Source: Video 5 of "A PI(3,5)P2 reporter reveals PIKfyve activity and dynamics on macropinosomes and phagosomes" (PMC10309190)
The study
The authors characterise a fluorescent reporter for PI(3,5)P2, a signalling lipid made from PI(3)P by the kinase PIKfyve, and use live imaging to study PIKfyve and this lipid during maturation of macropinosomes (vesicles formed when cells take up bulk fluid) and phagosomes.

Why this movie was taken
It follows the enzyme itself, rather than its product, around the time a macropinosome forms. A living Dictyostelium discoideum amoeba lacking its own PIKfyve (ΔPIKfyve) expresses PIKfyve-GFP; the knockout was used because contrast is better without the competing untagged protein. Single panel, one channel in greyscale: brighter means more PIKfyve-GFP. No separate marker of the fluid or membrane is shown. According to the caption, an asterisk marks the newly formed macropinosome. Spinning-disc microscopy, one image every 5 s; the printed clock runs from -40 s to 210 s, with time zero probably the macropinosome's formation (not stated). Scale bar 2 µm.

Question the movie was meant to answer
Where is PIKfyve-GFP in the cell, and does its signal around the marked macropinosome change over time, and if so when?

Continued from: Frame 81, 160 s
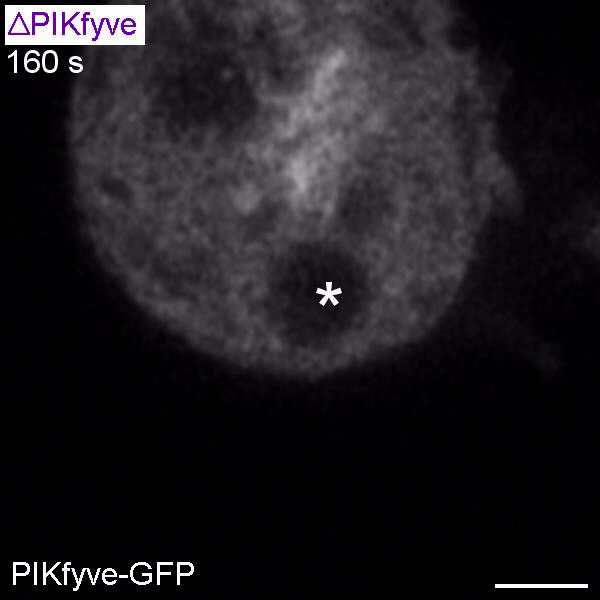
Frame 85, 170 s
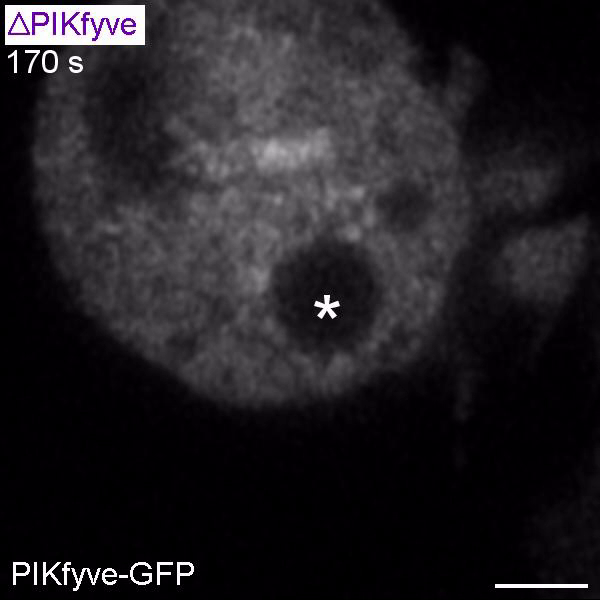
The marked macropinosome still carries some PIKfyve, but much less than at its fullest. At 165 s it is cut sharply at about 2.5 µm, nearer its full width, and a thin, broken line of enzyme follows its inner end and the flank facing the cell interior. This rim is about 1.3 times as bright as the cytosol, against about 1.7 times in an equally wide section at 55 s, so a third to a half of the bound enzyme remains. At 170 s the section is smaller, about 2.2 µm, and only a few spots remain at its edge. Partial release from the original macropinosome is the likeliest reading, since the coat has not grown over 40 s as a newly loading one would.

The PIKfyve-bearing endosomes reach the vacuole's inner side at 165 s, but their main band lies about 1.6 µm away at 170 s, so contact is again transient and fusion is not shown. A deeper vacuole shows a clear PIKfyve rim at 165 s, so other compartments still hold enzyme.

Lobes beside the cell carry only diffuse signal; they may be its projections or a neighbour.

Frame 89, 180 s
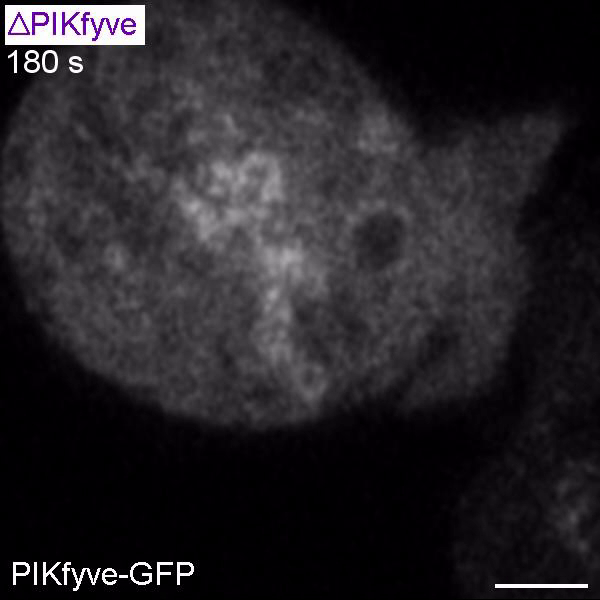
The amoeba has carried the marked macropinosome out of the optical section, so how much more PIKfyve it releases cannot be followed. At 175 s its profile is smaller and hazier, about 1.8 µm, with no clear rim, and by 180 s it is gone. The large uncoated compartment vanishes at the same step, so a plane shift explains this better than fusion or collapse.

PIKfyve-bearing endosomes crowd the vacuole's inner side at 175 s, then extend at 180 s as a chain about 5 µm long toward the cell edge, ending in a small ring about 0.7 µm across. Such ring-shaped units again suggest enzyme on individual endosomal membranes, though none is seen fusing. The small vacuole persists with at most a faint, partial rim.

The lobes join the cell body in a broad, pointed projection by 180 s, which favours the amoeba's own protrusions over a neighbour. They are probably actin-driven and show no PIKfyve enrichment at their edge. A hollow between lobe and body at 175 s could be another cup, but it is nearly lost in the next section, so closure cannot be claimed.

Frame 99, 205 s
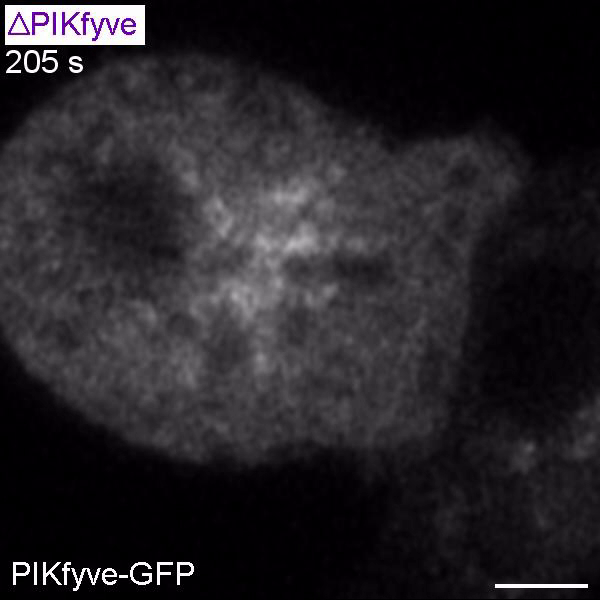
The amoeba is gathering its PIKfyve-bearing endosomes into a central cluster, with the chain of 180 s replaced by a mass about 4 µm across at 185 to 190 s that then spreads into strands. This probably reflects endosomes moving and regrouping along the cytoskeleton, though the shifting plane also alters the pattern. The enzyme stays concentrated there, so late endosomal PIKfyve persists, but no marked macropinosome returns and its final coat cannot be judged.

The large compartment beside the cluster still has no continuous PIKfyve rim, even when sharply cut as an angular profile at 190 s and a round one at 200 s. It is nearly lost at 195 s and back 5 s later, so a focal change is likelier than emptying and refilling. A deformable body that persists beside the endosomal cluster fits the nucleus better than a contractile vacuole, though no marker shows which it is. By 205 s, a narrow uncoated space about 2 µm long lies beside the PIKfyve strands, perhaps a flattened vacuole.

The amoeba extends its projection into a narrow fork by 190 s, then withdraws it to a blunt lobe, without PIKfyve enrichment or cup closure.

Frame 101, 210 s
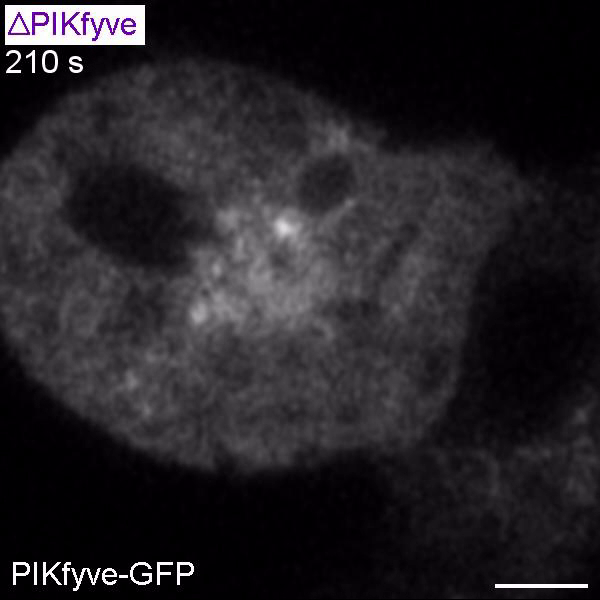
The amoeba ends the movie with PIKfyve still concentrated on its endosomes, now a compact mass about 3 µm across with one bright spot at its edge. The spot is probably a few enzyme-rich endosomes packed together, not a sudden burst of recruitment, because the section has also shifted: the large compartment is sharply dark again, about 2.9 µm long and still uncoated, while the narrow space of 205 s is no longer recognisable.

A round vacuole about 1.2 µm across appears near the cell edge without a clear coat. A thin PIKfyve strand, about 0.8 µm long, runs against its inner flank, perhaps a tubule or aligned endosomes. It is unmarked and cannot be linked to the original macropinosome. The cell's protrusion stays blunt, without enrichment.

Overall, the macropinosome began recruiting PIKfyve about 20 to 25 s after time zero, was almost encircled by 45 s and held a full coat until about 75 s. By 150 to 165 s, sections of the same width carried clearly less enzyme, so partial release is likely, though the vacuole was out of view in between and complete release is not shown.

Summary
Dictyostelium takes up fluid in cups of plasma membrane, then changes the membrane's lipids and proteins as each macropinosome matures. In other work, PI(3)P appears on new macropinosomes and recruits PIKfyve, which converts it to PI(3,5)P2. Here, PIKfyve already coated an older vacuole and endosomal clusters at -40 s. A cup opened at -35 s and its lips met by -15 s, with no enzyme enriched on its membrane. The sealed-looking macropinosome stayed bare at 5 to 10 s, gained a faint partial line at 20 to 25 s and was nearly encircled by 45 s. Its coat then held at about 1.5 to 1.7 times the cytosol until 75 s. This gradual, broad loading fits binding from the cytosol, although neighbouring endosomes and a coated vacuole touched it and may have contributed; no fusion was seen. The macropinosome left the section by 100 s. A vacuole that returned at the same place from 115 to 125 s carried only a weak, broken coat, about 1.3 times the cytosol at best (150 and 165 s), and was gone by 180 s. Endosomes kept PIKfyve until 210 s.

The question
The movie answers this largely. PIKfyve-GFP is diffuse, probably in the cytosol, and concentrated on some vacuoles and small endosomes (-40 s, -15 s), without enrichment at the cell edge or cup. Around the marked macropinosome, the signal clearly rises: absent from -15 to 10 s, uncertain in the blurred section at 15 s, first faint at 20 to 25 s, nearly complete at 45 s and level until 75 s. It probably falls later, because sections of the same width are clearly dimmer at 150 to 165 s than at 50 to 55 s, and the coat does not grow again over 40 s. The start of the fall lies between 80 and 125 s and cannot be timed, since the vacuole leaves the plane; its return to the same place favours one vacuole but does not prove it. On phagosomes, PIKfyve-GFP stays from about 30 to 120 s after engulfment (PMC13143211), a similar course. This is one event in one cell, and enzyme location does not show activity.

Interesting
1. PIKfyve seems to leave the macropinosome although other compartments keep it (150, 165 s). On phagosomes PI(3)P lasts at least 50 min (PMC13143211), so loss of the docking lipid may not be the cause; another signal could release the enzyme. The dimming is fairly certain, its cause unknown. Volumetric imaging of PIKfyve with PI(3)P and PI(3,5)P2 probes on dextran-loaded macropinosomes would test this.

2. PIKfyve-bearing endosomes touch the macropinosome (65, 80, 130 to 140, 165 s), and a coated vacuole presses against it at 55 and 70 s. Late macropinosomes are known to fuse with new ones (PMC8980073), but passing by is equally possible here; confidence is low. Fast volumetric imaging with dextran-loaded endosomes would show content mixing, and photobleaching would separate cytosolic from vesicular supply.

3. A large uncoated compartment, about 3 µm across, lies beside the endosomal cluster (-15 s, 190 s, 210 s). It is probably the nucleus: a similar body stays beside the cluster for about 12 min in the companion phagosome movie, and the centrosome is attached to the nucleus (PMC5946106). A contractile vacuole is less likely but not excluded. A DNA stain with dajumin would settle it.

4. The macropinosome rounds by 45 s, becomes angular at 50 s and pointed at 60 s, then rounds by 65 s. Motors, cytoskeleton or neighbours may deform it. I am moderately sure of the shape change, though not its cause. Volumetric imaging with actin and microtubule markers, plus acute drug inhibition, would test this.

